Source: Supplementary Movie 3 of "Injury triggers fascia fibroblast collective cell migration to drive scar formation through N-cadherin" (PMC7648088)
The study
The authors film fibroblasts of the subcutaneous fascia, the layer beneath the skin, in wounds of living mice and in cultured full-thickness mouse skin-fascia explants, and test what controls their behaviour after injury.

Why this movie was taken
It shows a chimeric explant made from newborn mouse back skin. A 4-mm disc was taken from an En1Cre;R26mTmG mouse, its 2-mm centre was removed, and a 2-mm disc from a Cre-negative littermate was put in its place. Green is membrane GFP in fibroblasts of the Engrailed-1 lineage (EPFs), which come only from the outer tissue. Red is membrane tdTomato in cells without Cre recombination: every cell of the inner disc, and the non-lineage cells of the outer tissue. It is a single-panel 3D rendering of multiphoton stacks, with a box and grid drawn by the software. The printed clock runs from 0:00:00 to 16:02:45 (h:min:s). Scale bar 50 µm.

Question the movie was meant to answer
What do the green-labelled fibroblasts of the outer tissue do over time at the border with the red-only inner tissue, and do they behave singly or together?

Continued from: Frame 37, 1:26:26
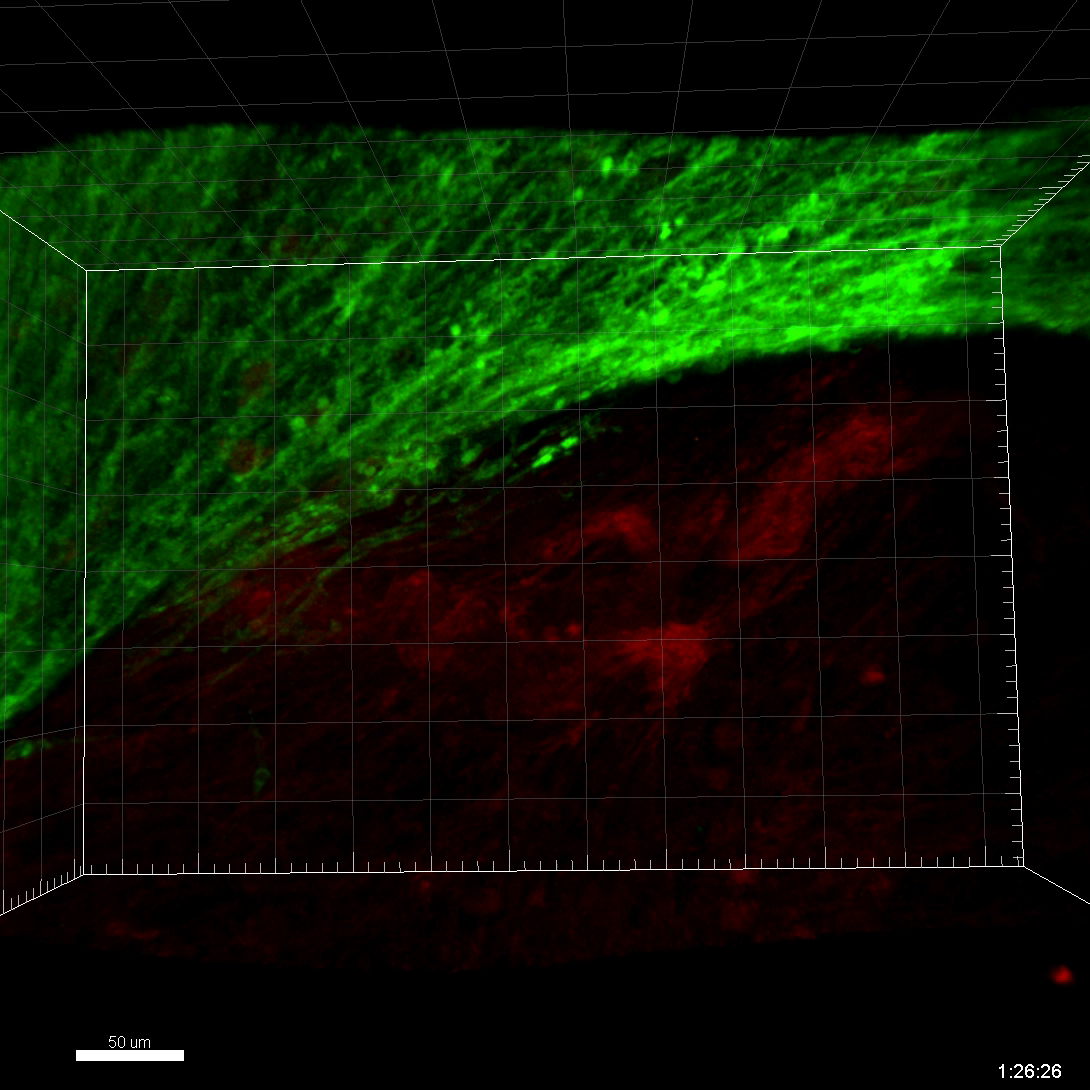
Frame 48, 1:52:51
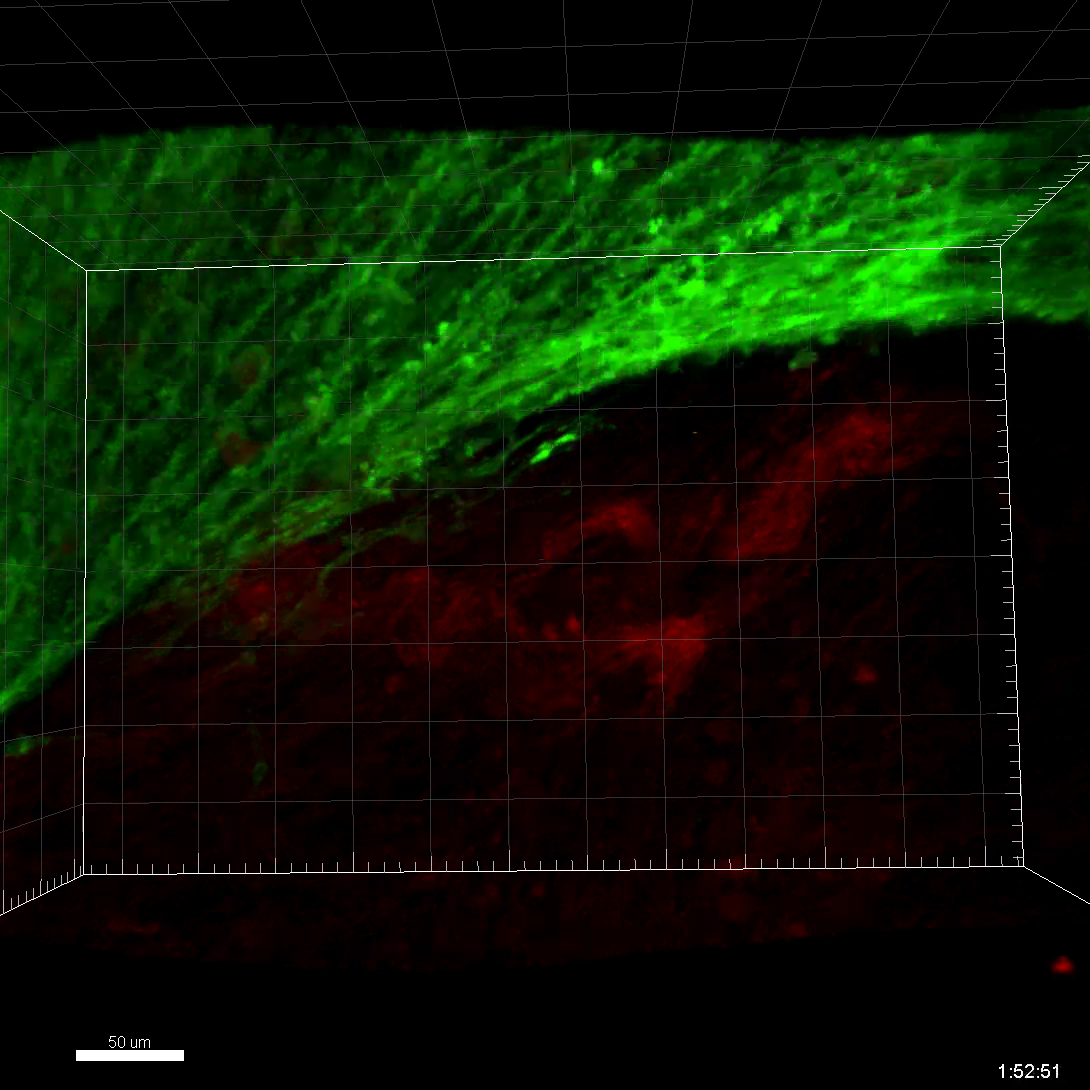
The EPF front still has not invaded, but its free edge is changing: a small, dim GFP-positive body, about 10 µm across, now sits in the gap just off the thick rim, where none was resolvable before. It must come from the outer ring, and could be a rounded EPF leaving the rim, a shed membrane fragment, or a cell brought into view by a change in depth. It has no obvious elongated leading process, so I would not call it single-cell migration unless it moves on. The rim beside it is also more uneven.

The inner disc's shift toward the outer ring has nearly stopped, at about 1–2 µm per new view since 1:07. With steps of about 5, 4 and 3 µm before that, this slowing fits a soft explant settling or relaxing better than steady fibroblast contraction. Behind the rim, EPFs and the tdTomato-positive cells among them have moved about 5 µm, partly along the border, while the two bright EPFs ahead move less. This looks like outer tissue being carried or deformed as a sheet rather than EPFs crawling; matrix tension or tilt could contribute.

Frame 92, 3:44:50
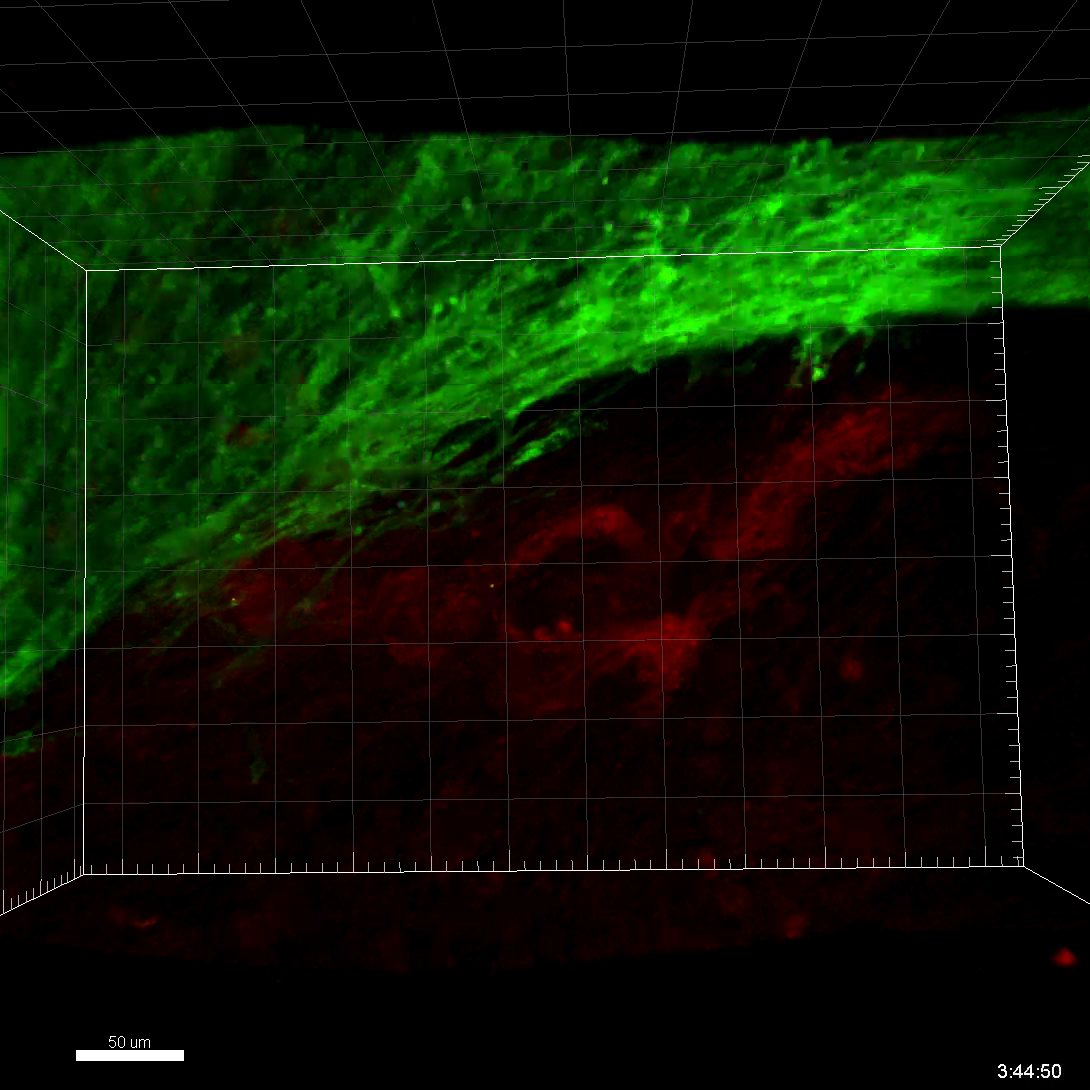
EPFs are now sending processes out of the thick rim into the gap, the first convincing protrusive activity. The small GFP-positive body noted earlier brightens, elongates and branches, and by about 2:45 seems joined to the rim by a stalk. A second projection appears beside it, and by 3:44 they form an irregular tuft reaching roughly 25 µm from the rim. This persistent growth makes a shed fragment unlikely. Actin-driven extension along residual matrix is probable; faint tdTomato-positive strands lie beside the tuft and may mark a bridge of tissue or matrix.

The dense rim itself retreats by several micrometres while the facing inner tissue moves much less, so the gap widens slightly. Part of the tuft's length reflects that retreat, but its tip also advances inward. Contraction of the outer matrix could pull the rim back, though tilt remains possible.

Neighbouring EPFs are protruding from one site while still attached, which hints at local cooperation but does not yet show collective invasion. The two bright EPFs ahead dim and merge into thin strands without advancing.

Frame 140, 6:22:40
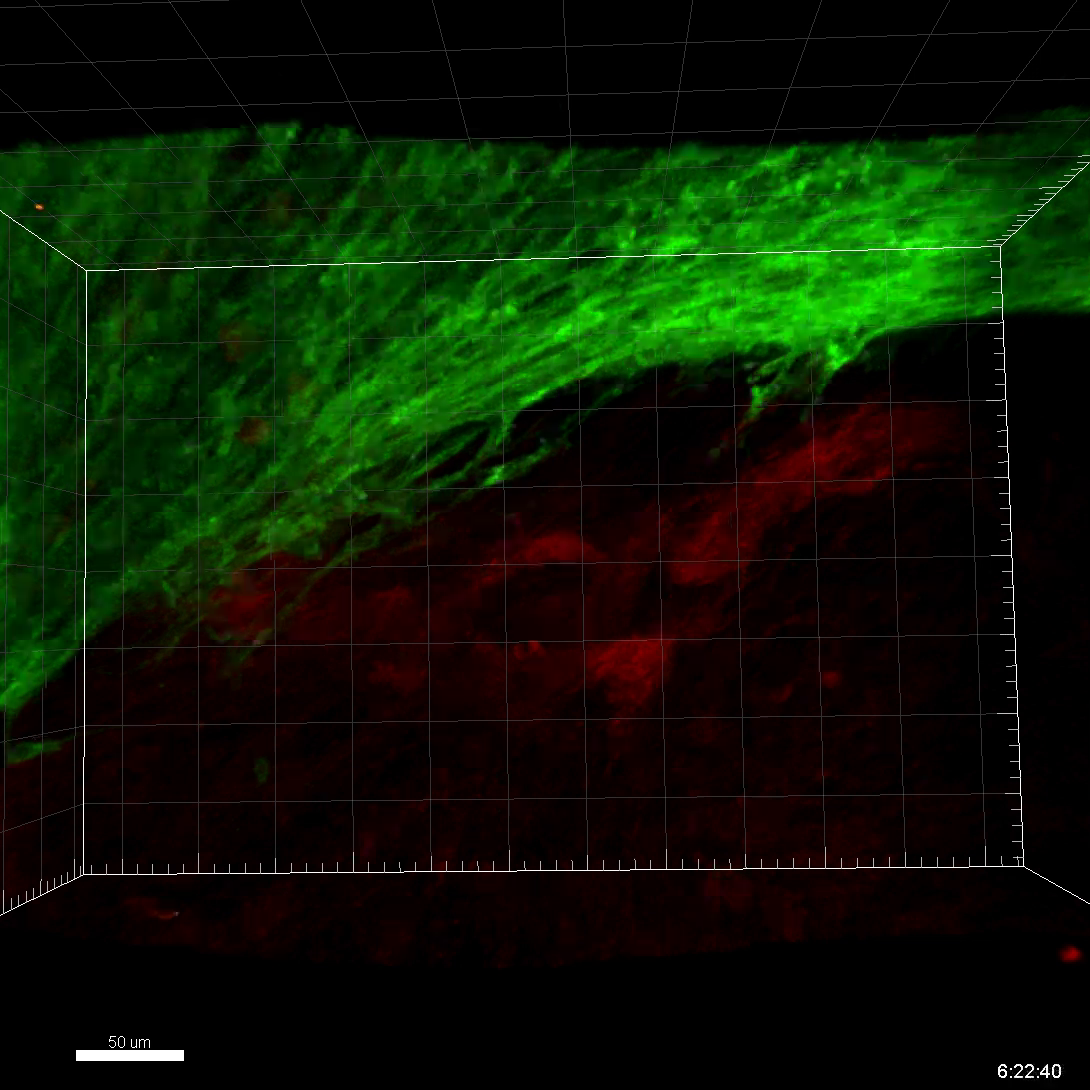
The EPFs are now extending into the gap as connected, branching strands, not leaving as isolated cells. Between 3:44 and about 5:14 the tuft's tip advances obliquely inward at roughly 25 µm/h, but the inner tissue drifts the same way; relative to it the rate is about 17 µm/h. The tip then gains no inward distance, while the base thickens into a triangular cusp of rim. This suggests neighbouring EPFs feeding into the strand, with tension across its attachment. Faint tdTomato-positive strands beside it could be a track or bridge, but firm contact is not resolved.

Farther along the border, a second cusp forms where a bright EPF strand joins the rim to the cells ahead of it. The inner disc has meanwhile begun to slide: tdTomato-positive structures near the gap move about 20 µm along the border and 13 µm away from the outer ring, so drift or deformation explains part of those cells' displacement.

Behind both sites, EPFs lie in more parallel bundles than at 3:44. This mostly restores the order they had at the start, so added tension is possible but not shown. Local group extension is now visible; the whole front has barely advanced.

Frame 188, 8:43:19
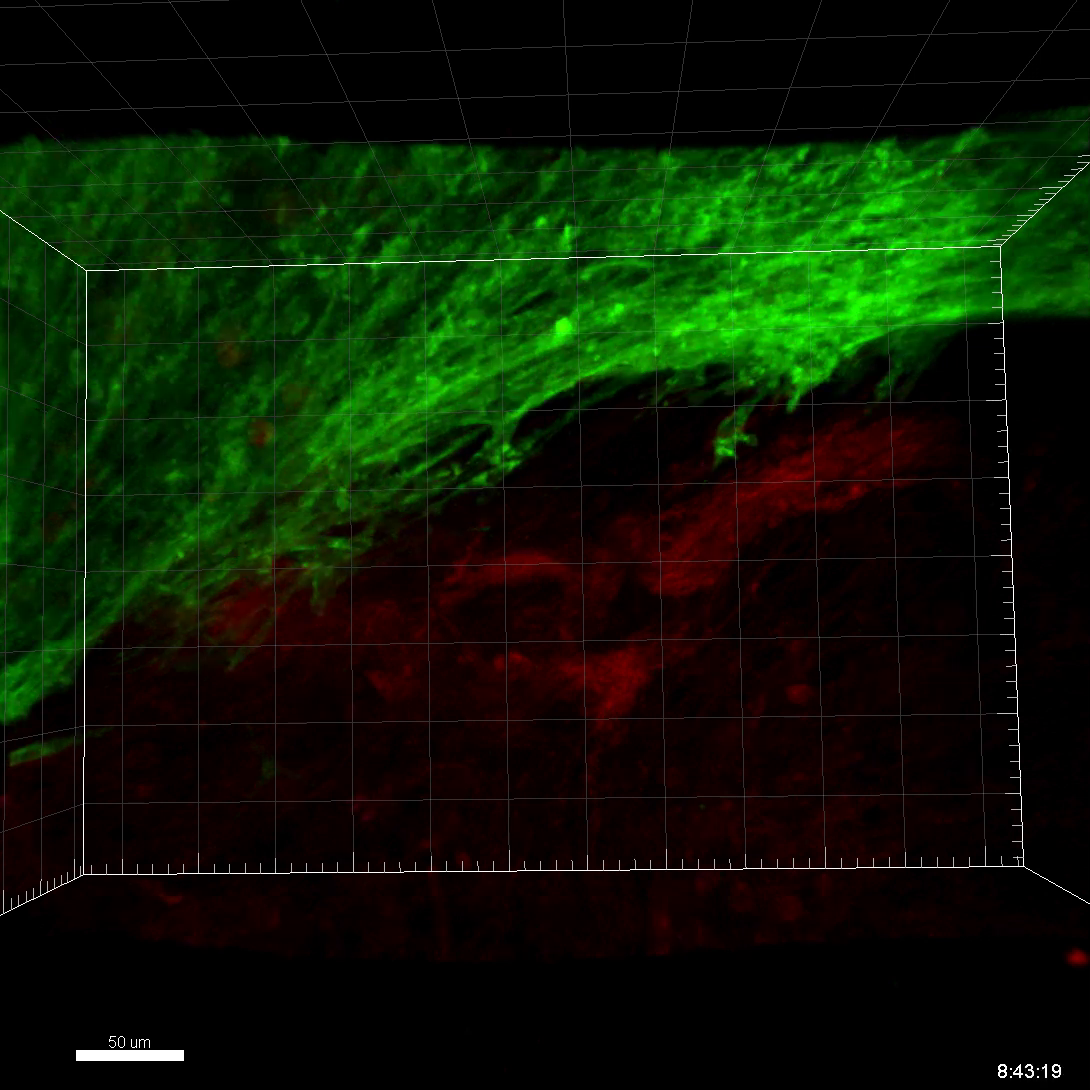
One EPF in the gap is now drawing away from its neighbours. The branched tip resolves into a spindle-shaped cell by about 7:15, connected to the rim cusp only by thin strands. Its leading end then forks, and the cell shortens into a compact body with stubby processes by 8:43, its rear link barely visible. A fibroblast losing grip at its front and re-probing would probably look like this. My statement that EPFs were not leaving as isolated cells now needs softening, though a fine tether may persist.

The cell's leading tip gains nothing on the inner tissue, which is carried about 10–12 µm along the border and 6–7 µm away from the outer ring; after reaching forward until about 8:12, the tip ends only about 5 µm farther inward than at 6:22. The bulk of the cell, however, moves up behind its tip by some 15 µm beyond that drift, so the front probably gripped long enough for the body to be pulled forward.

Meanwhile, the cusp behind it pushes out blunt fingers and shorter processes appear farther along the rim, so several EPFs are protruding near one another. The rim itself stays dense and aligned, and the gap remains open. Protrusion is therefore spreading locally, without coordinated advance of the whole front.

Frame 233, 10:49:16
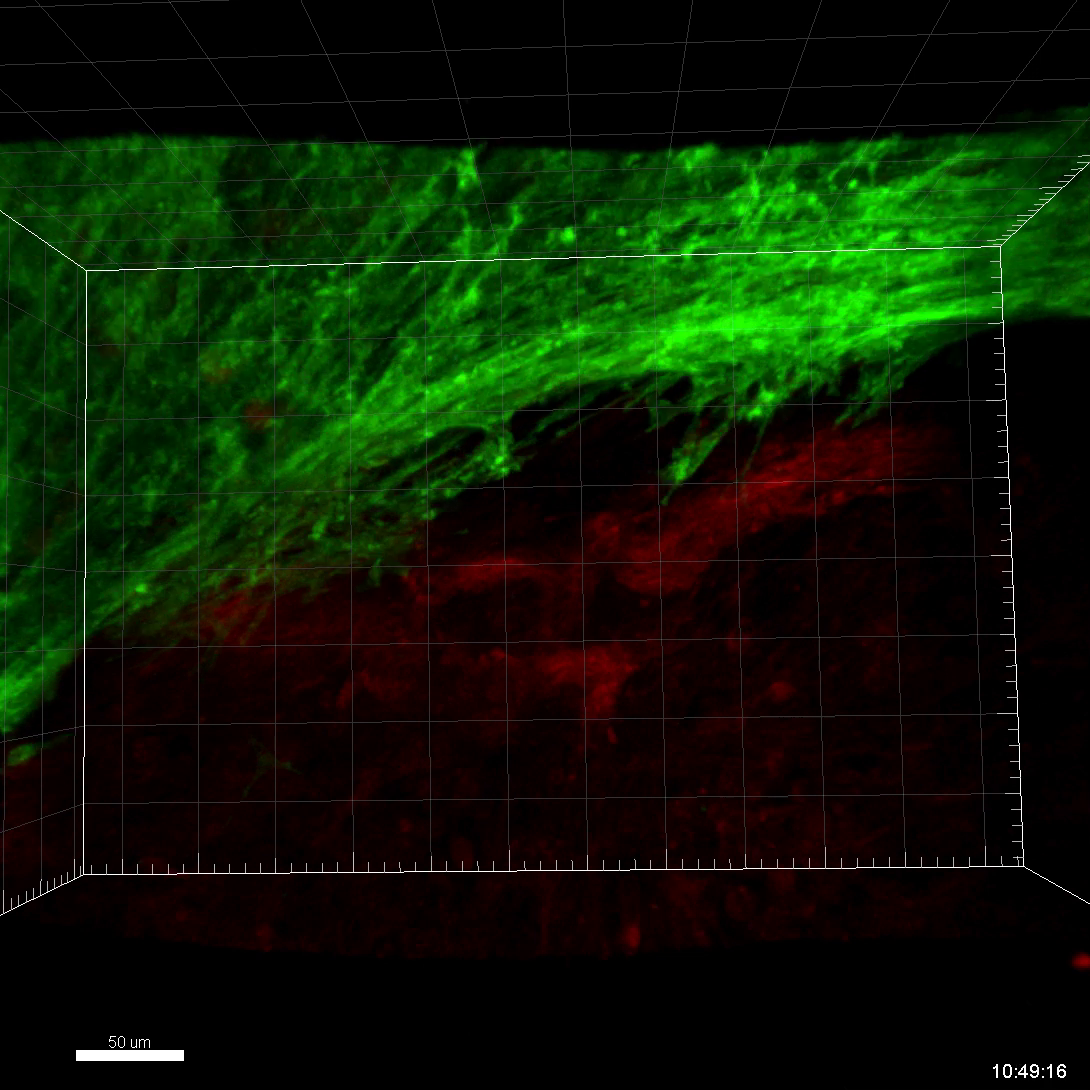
EPFs are now reaching across the gap as a row of neighbouring protrusions, with the partly detached cell reaching farthest into it. That cell moves in stop-and-start fashion: it stretches into a spindle by about 9:00, shortens, stretches again near 9:47, contracts into a forked body by 10:07, then re-extends. Such cycles are typical of fibroblasts that grip ahead, contract and release behind. The compact shape I noted at 8:43 was therefore one phase of crawling, not a lasting retreat.

Its tip gains roughly 20 µm inward and has almost reached the tdTomato-positive tissue; it also travels about 23 µm along the border, a little under half of it shared with that tissue, which drifts about 10 µm. The first EPF process to overlie the tdTomato-positive edge belongs to a neighbour at the cusp: a blunt tip by 9:42, then a thin process, though contact in depth is uncertain.

Other EPFs extend several roughly parallel processes from the cusp and rim. Shared matrix tracks or tension probably align them. Their bases remain in the dense rim, which barely advances, so this is clustered outgrowth, not yet whole-front invasion. The isolated GFP-positive cell deeper in the disc now shows branching processes, though depth may contribute.

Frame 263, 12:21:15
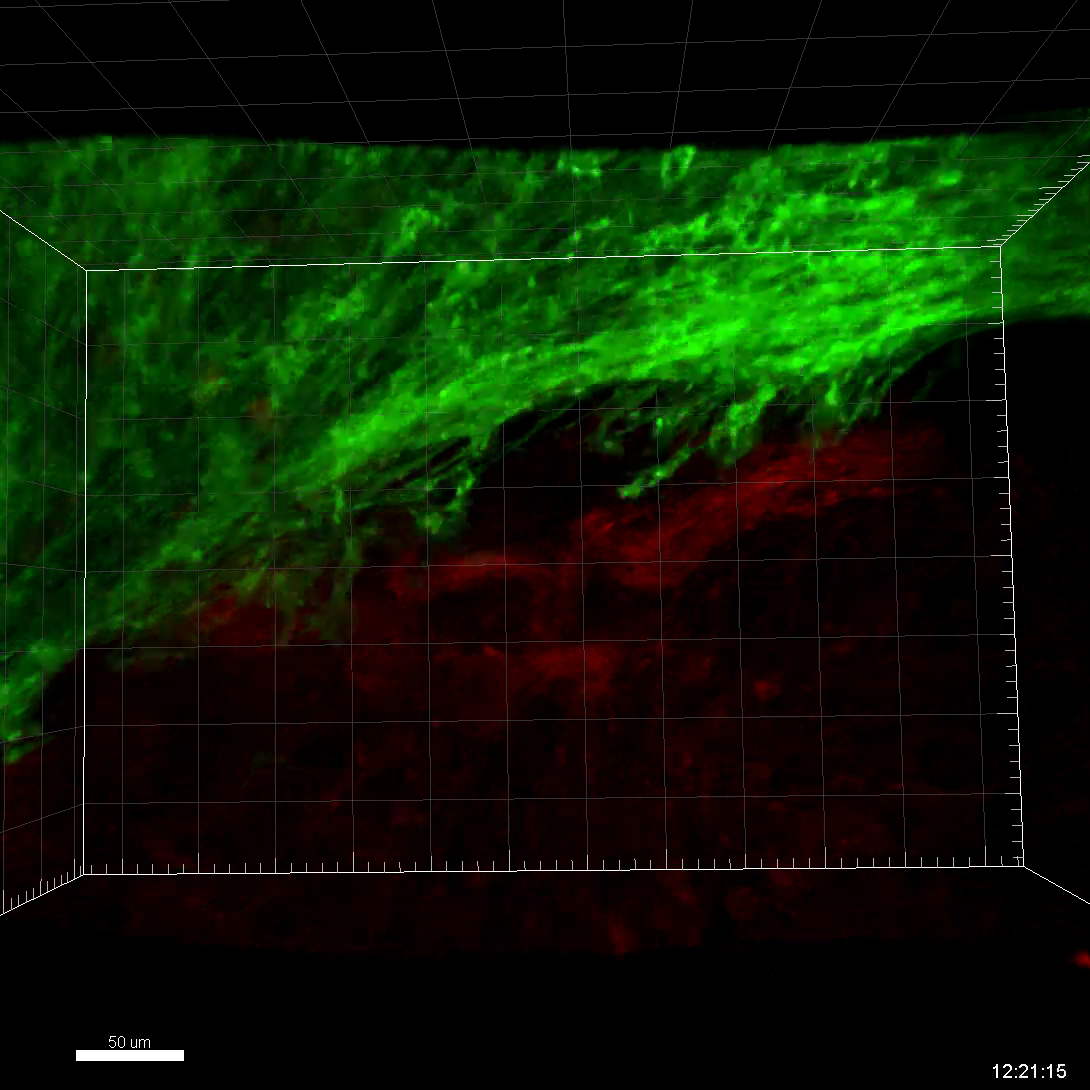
EPFs are now advancing at several sites along the border, and the original lead cell no longer sets the pace. That cell stretches forward until about 11:50, forks at its tip near 12:05, then extends along the tdTomato-positive edge. Its tip gains almost no inward distance but travels about 20 µm along the border, roughly 6 µm of it shared with drifting inner tissue. It probably probes that edge, fails to hold, and follows an easier matrix track.

Its neighbours catch up: strands beside it thicken, and some now reach or overlie the tdTomato-positive edge, although contact in depth is uncertain. At the second cusp, EPFs move steadily, some 25–30 µm inward, as a looped, branching group still linked to the rim. Where the tissues already meet, EPF strands overlap the inner disc more widely.

This favours grouped, connected invasion over single-cell escape, although adhesion between cells is not shown. The rim itself stays nearly fixed. The deep isolated cell fades, consistent with a depth change.

